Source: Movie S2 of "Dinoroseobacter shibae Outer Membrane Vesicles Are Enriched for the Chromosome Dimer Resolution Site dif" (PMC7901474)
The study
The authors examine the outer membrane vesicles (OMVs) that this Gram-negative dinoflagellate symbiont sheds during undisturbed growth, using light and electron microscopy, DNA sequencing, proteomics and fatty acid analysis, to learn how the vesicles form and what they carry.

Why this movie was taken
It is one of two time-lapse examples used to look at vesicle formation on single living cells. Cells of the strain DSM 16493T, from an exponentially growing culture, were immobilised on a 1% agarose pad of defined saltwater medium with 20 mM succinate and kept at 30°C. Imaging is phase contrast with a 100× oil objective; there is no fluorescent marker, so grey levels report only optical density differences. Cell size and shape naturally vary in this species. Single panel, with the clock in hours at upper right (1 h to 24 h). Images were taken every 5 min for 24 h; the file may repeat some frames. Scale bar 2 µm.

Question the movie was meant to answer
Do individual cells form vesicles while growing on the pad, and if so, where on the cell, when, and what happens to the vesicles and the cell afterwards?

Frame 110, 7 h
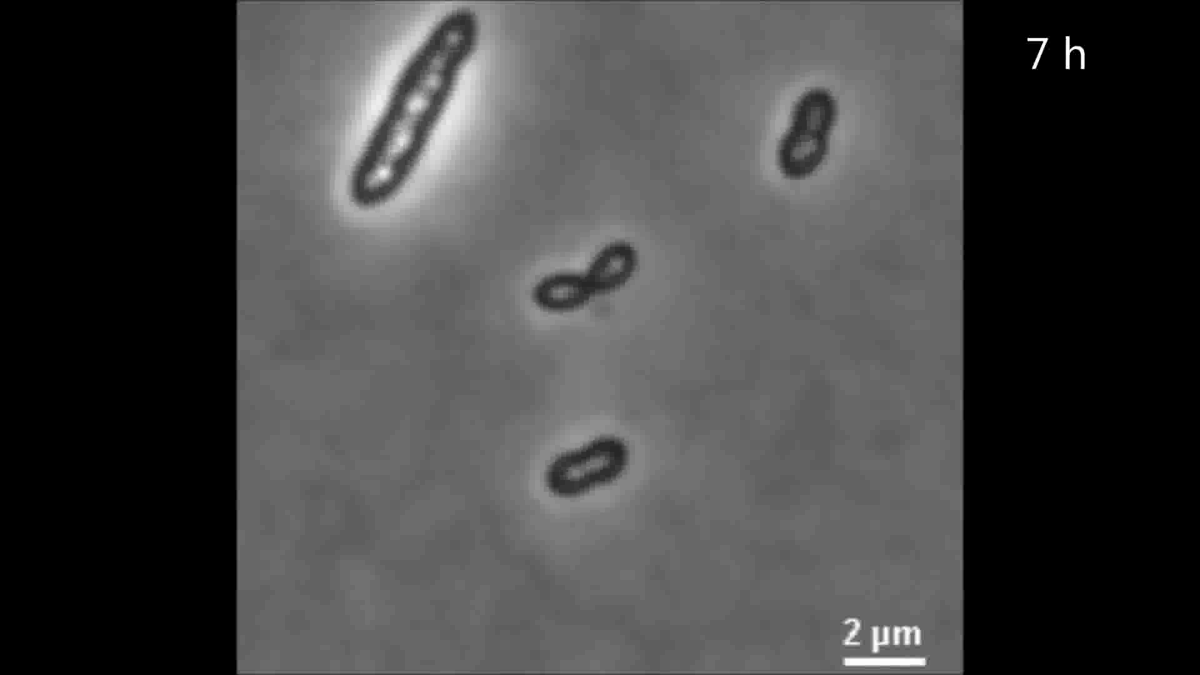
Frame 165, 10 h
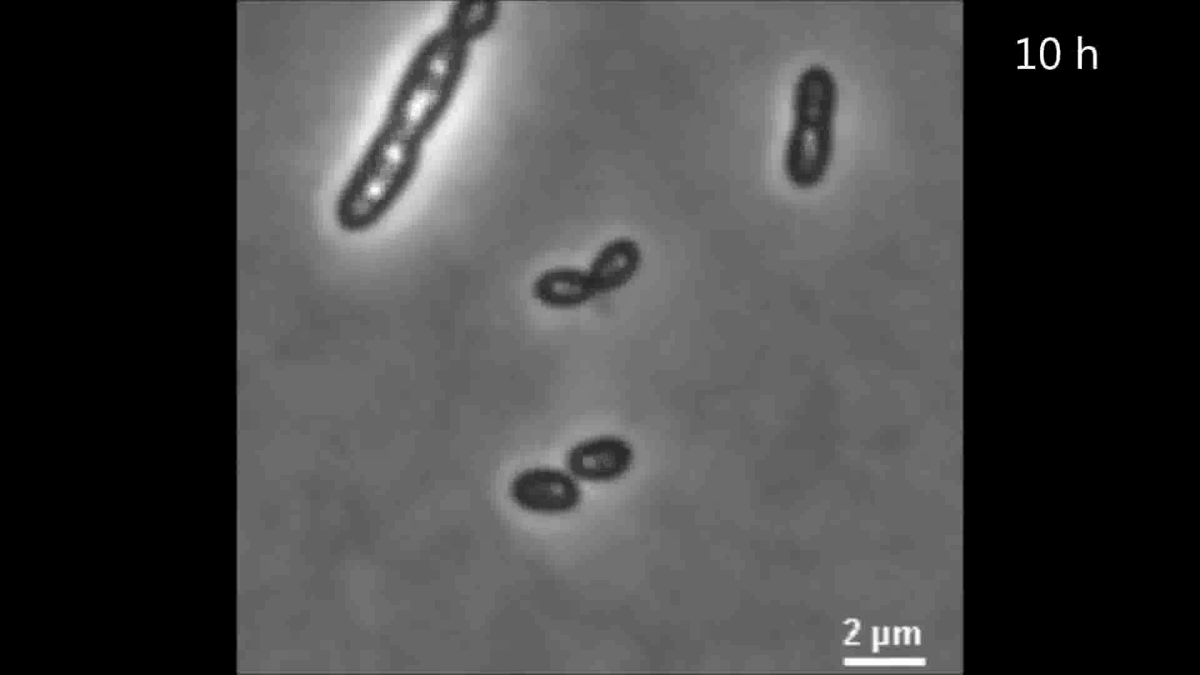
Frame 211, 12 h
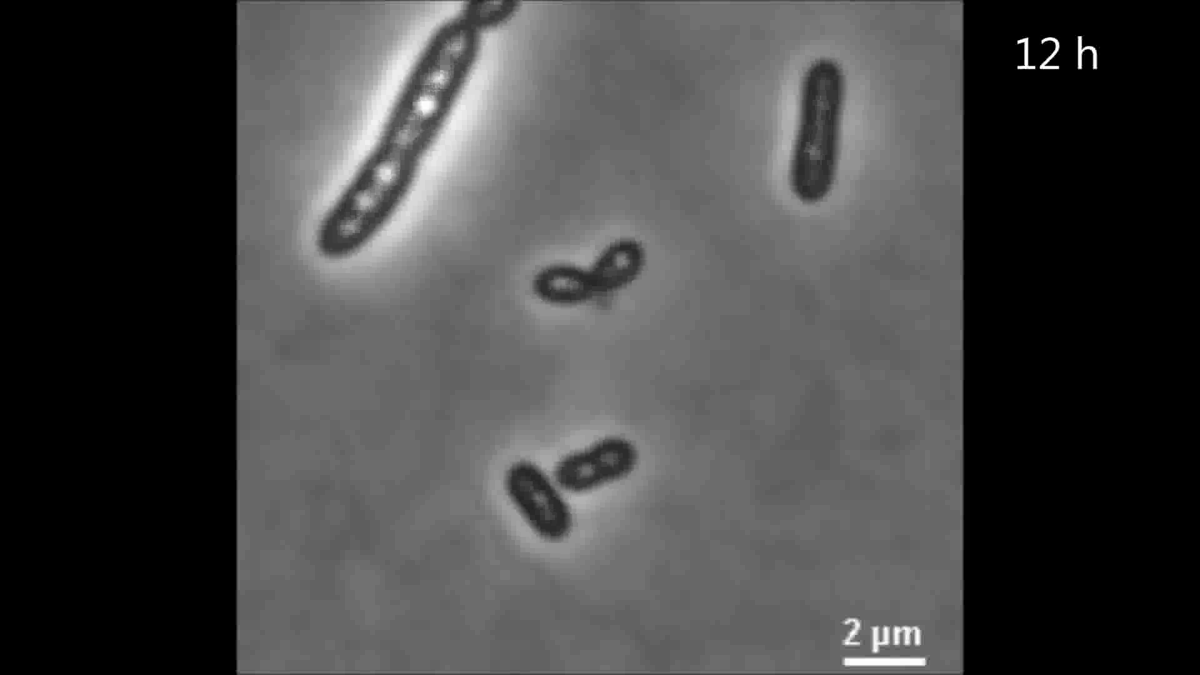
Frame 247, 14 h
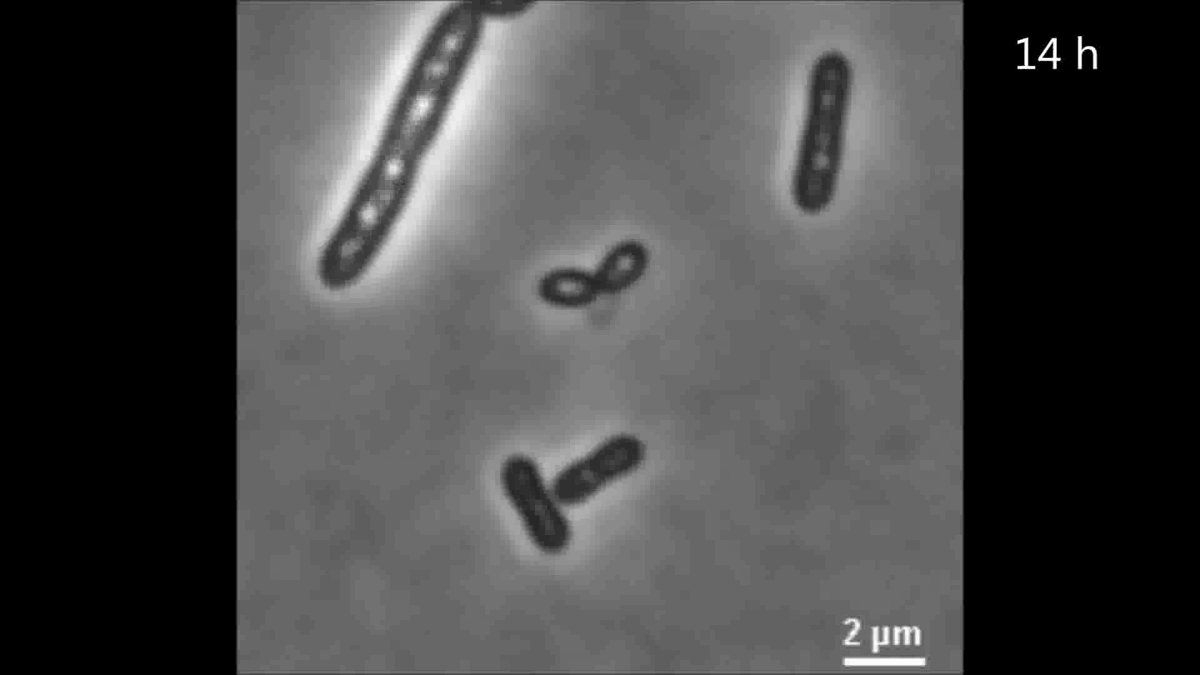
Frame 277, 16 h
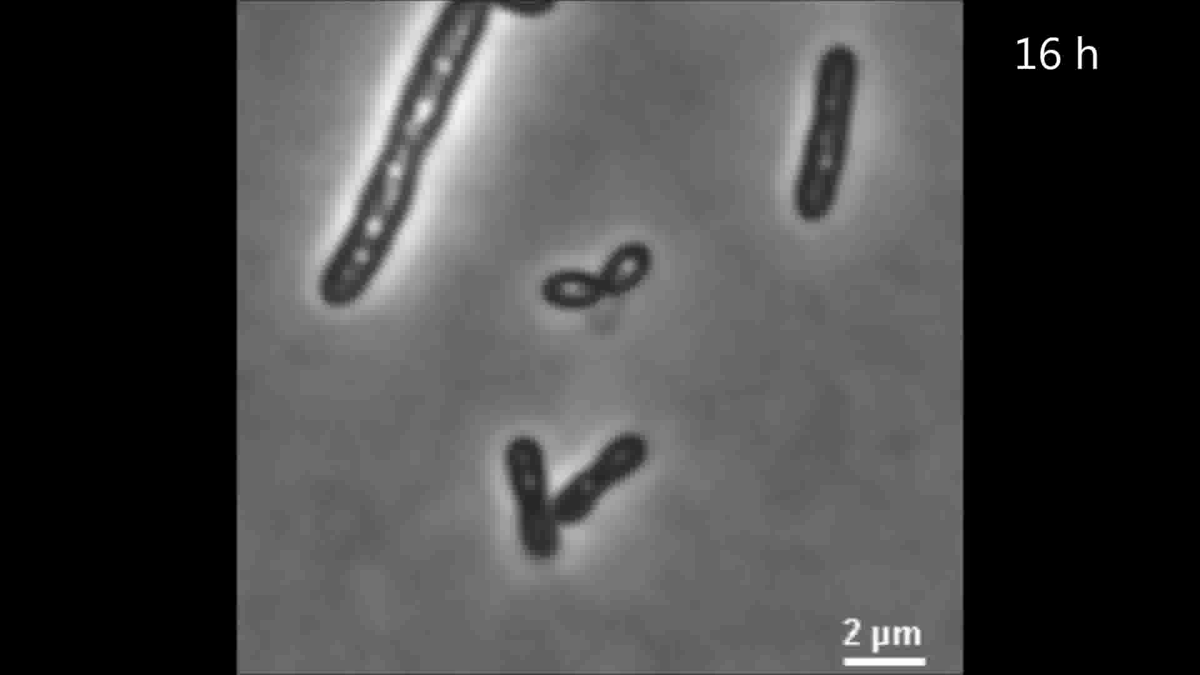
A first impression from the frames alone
Two tiny arrested daughters feed one vesicle whose membrane area may rival their own outer membrane. Seen: a faint body appears at the junction during the clock's fifth hour. After 13 h it becomes a pale round bleb, reaching about 0.7 µm at 14 h, 1.1 µm at 18 h, 1.45 µm at 21 h and 1.8-1.9 µm at 24 h. The daughters neither lengthen nor visibly shrink. Established: bilayers stretch only a few percent, so this much enlargement needs new or previously folded membrane. Inference: if the vesicle is roughly spherical, its final surface is about 11 µm², against roughly 8 µm² estimated earlier for the pair. The arrested cells would then still export envelope lipid on the scale of a full cell doubling, all through one septal site. This would be growth diverted from wall to membrane rather than small OMV shedding. Alternatives are flattening under the pad, which changes the area estimate, or a slow-leak or autolytic bleb from dying cells.

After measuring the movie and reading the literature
One stalled bacterial pair grows a cell-sized bleb
In one joined pair of bacterial daughters that had almost stopped growing, a single pale body swelled at the division site for about ten hours until its surface, if it is a closed sac, was roughly 60 to 130 percent of the pair's own; whether it is newly made membrane was not tested.

What cannot be tested here comes first. The movie has no membrane, lipid, wall or viability marker, so the claim that these cells divert growth from wall to membrane is inference. It also rests on one pair: of two stalled pairs in the two movies, one made a giant body.

The body itself is real. Nothing sits beside the central pair at frame 74; by frame 80 a faint spot is at the junction. It becomes a round pale body 0.97 µm wide at about 13.7 h, 1.20 at 18 h, 1.48 at 21 h and 1.75 at 23 h, then levels at 1.77-1.79 (checked). A thin stalk links it to the junction for most of this time, uncertainly at the end. The pair grew from 1.65 to 2.02 µm² by frame 98, then almost stopped, ending at 2.17, while a neighbouring lineage grew about fivefold.

If the body is a closed sac, its surface is 9.8 µm² as a sphere and at least 4.9 µm² however flat, against 7-8 µm² for the pair, a ratio of 0.6-1.3. Flattening and stretching alone then cannot explain it: new or stored membrane must have entered. But a membrane boundary is not resolved. The body is dark only against the local halo and no darker than distant background. Contrast times area roughly doubled, but unevenly, and side contrast fell late, which points to some swelling by dilution. The pair's cores brightened. A leaky pair or a gel-like droplet therefore remain possible.

Movie S1 has no giant body. Its upper pair stalls at a similar size beside small bodies. Its lower pair sheds small vesicles and slows, by more than half, without stopping (2.68 to 3.11 µm² over frames 140-260), then speeds up. This agrees in part with the paper's "halted" growth.

The paper calls the Movie S2 product a small OMV released in 1-2 h, and Fig. 1E appears to show another pair. The swelling, tethered body is not described in the parts read. Its kind is known: septal ballooning in Salmonella and tol-pal mutants and septal protrusions in Rhodobacter overexpressing cenK. What is left as new is one ten-hour growth record in an unmodified strain. A membrane dye with lipid and wall pulse labels would decide it.

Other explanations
1. Slow dying or leaky-cell bleb (23%). For: growth stopped, cores brightened from 85 to 118, body fades late. Against: dark rims and size persist about 20 h; bright cores also occur in the lower cell before it divides normally. Not tested for viability.
2. Hydrated polysaccharide, protein or DNA droplet without a limiting membrane (14%). For: no rim resolved, low contrast, core not darker than far background. Against: sharp circular edge and stalk; EM of other vesicles shows single-membrane sacs on necks, though these are about 100 nm.
3. Cytoplasm-filled herniation through a wall gap (5%). Against: far paler than the cells, which do not empty.
4. Optical, focus or water-pocket artefact (3%). Against: it stays with the junction and enlarges steadily for 10 h; none is seen by the other cells.
Fusion of small vesicles is a possible supply route; none was seen merging, but 5-min sampling could miss it.

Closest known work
Nearest opened: PMC7391070 (review). It describes Weigand and Rothfield 1976: outer membrane "ballooning" from the septal region into a large bleb in Salmonella lky mutants, and mid-cell blebs in tol-pal mutants. Same site and form. Left as new: a time course of about 10 h and an area estimate in an unmodified strain, from one pair.
PMC7901474 (source, opened): small septal OMVs in the same strain; the giant body is not reported.
PMC10470753 (opened): Rhodobacter sphaeroides overexpressing cenK, outer-membrane protrusions from incomplete septa. Engineered strain, no such time course in the passages read.
PMC13590524 (opened): E. coli inserts and sheds LPS after growth slows, in 80-95 nm OMVs. Same idea, not septal or giant.
PMC10913375 (opened in excerpts): DNA in OMVs, no new septal imaging found.
Gerding 2007 and Yeh 2010 (PMC4428343, PMC2944545) were unavailable, so they may hold closer cases. PMC7066135, PMC4458516: abstracts only.

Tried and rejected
Flattening as full explanation: rejected if the body is a closed sac (minimum 4.9 µm²).
Sphere against pancake: undecided; residuals nearly equal to f358, disc better later, but phase shade-off confounds it.
Added content by photometry: suggestive only; non-monotonic in a check, late contrast falls in a check.
My earlier statement that Movie S1's lower pair separates release from arrest was too strong. Its area rose 1.97 (f60) to 2.68 (f140), then only to 3.11 (f260), then to 4.48 (f429): growth slowed by more than half during release, but did not stop.
First pair segmentation failed because hole filling merged the frame border; fixed in a check. Lower-lineage area after about 16 h includes touching cells, so its late doubling time is rough.
Searches for a growing septal bleb in wild-type cells found no closer time-lapse; only open titles and abstracts are searched.

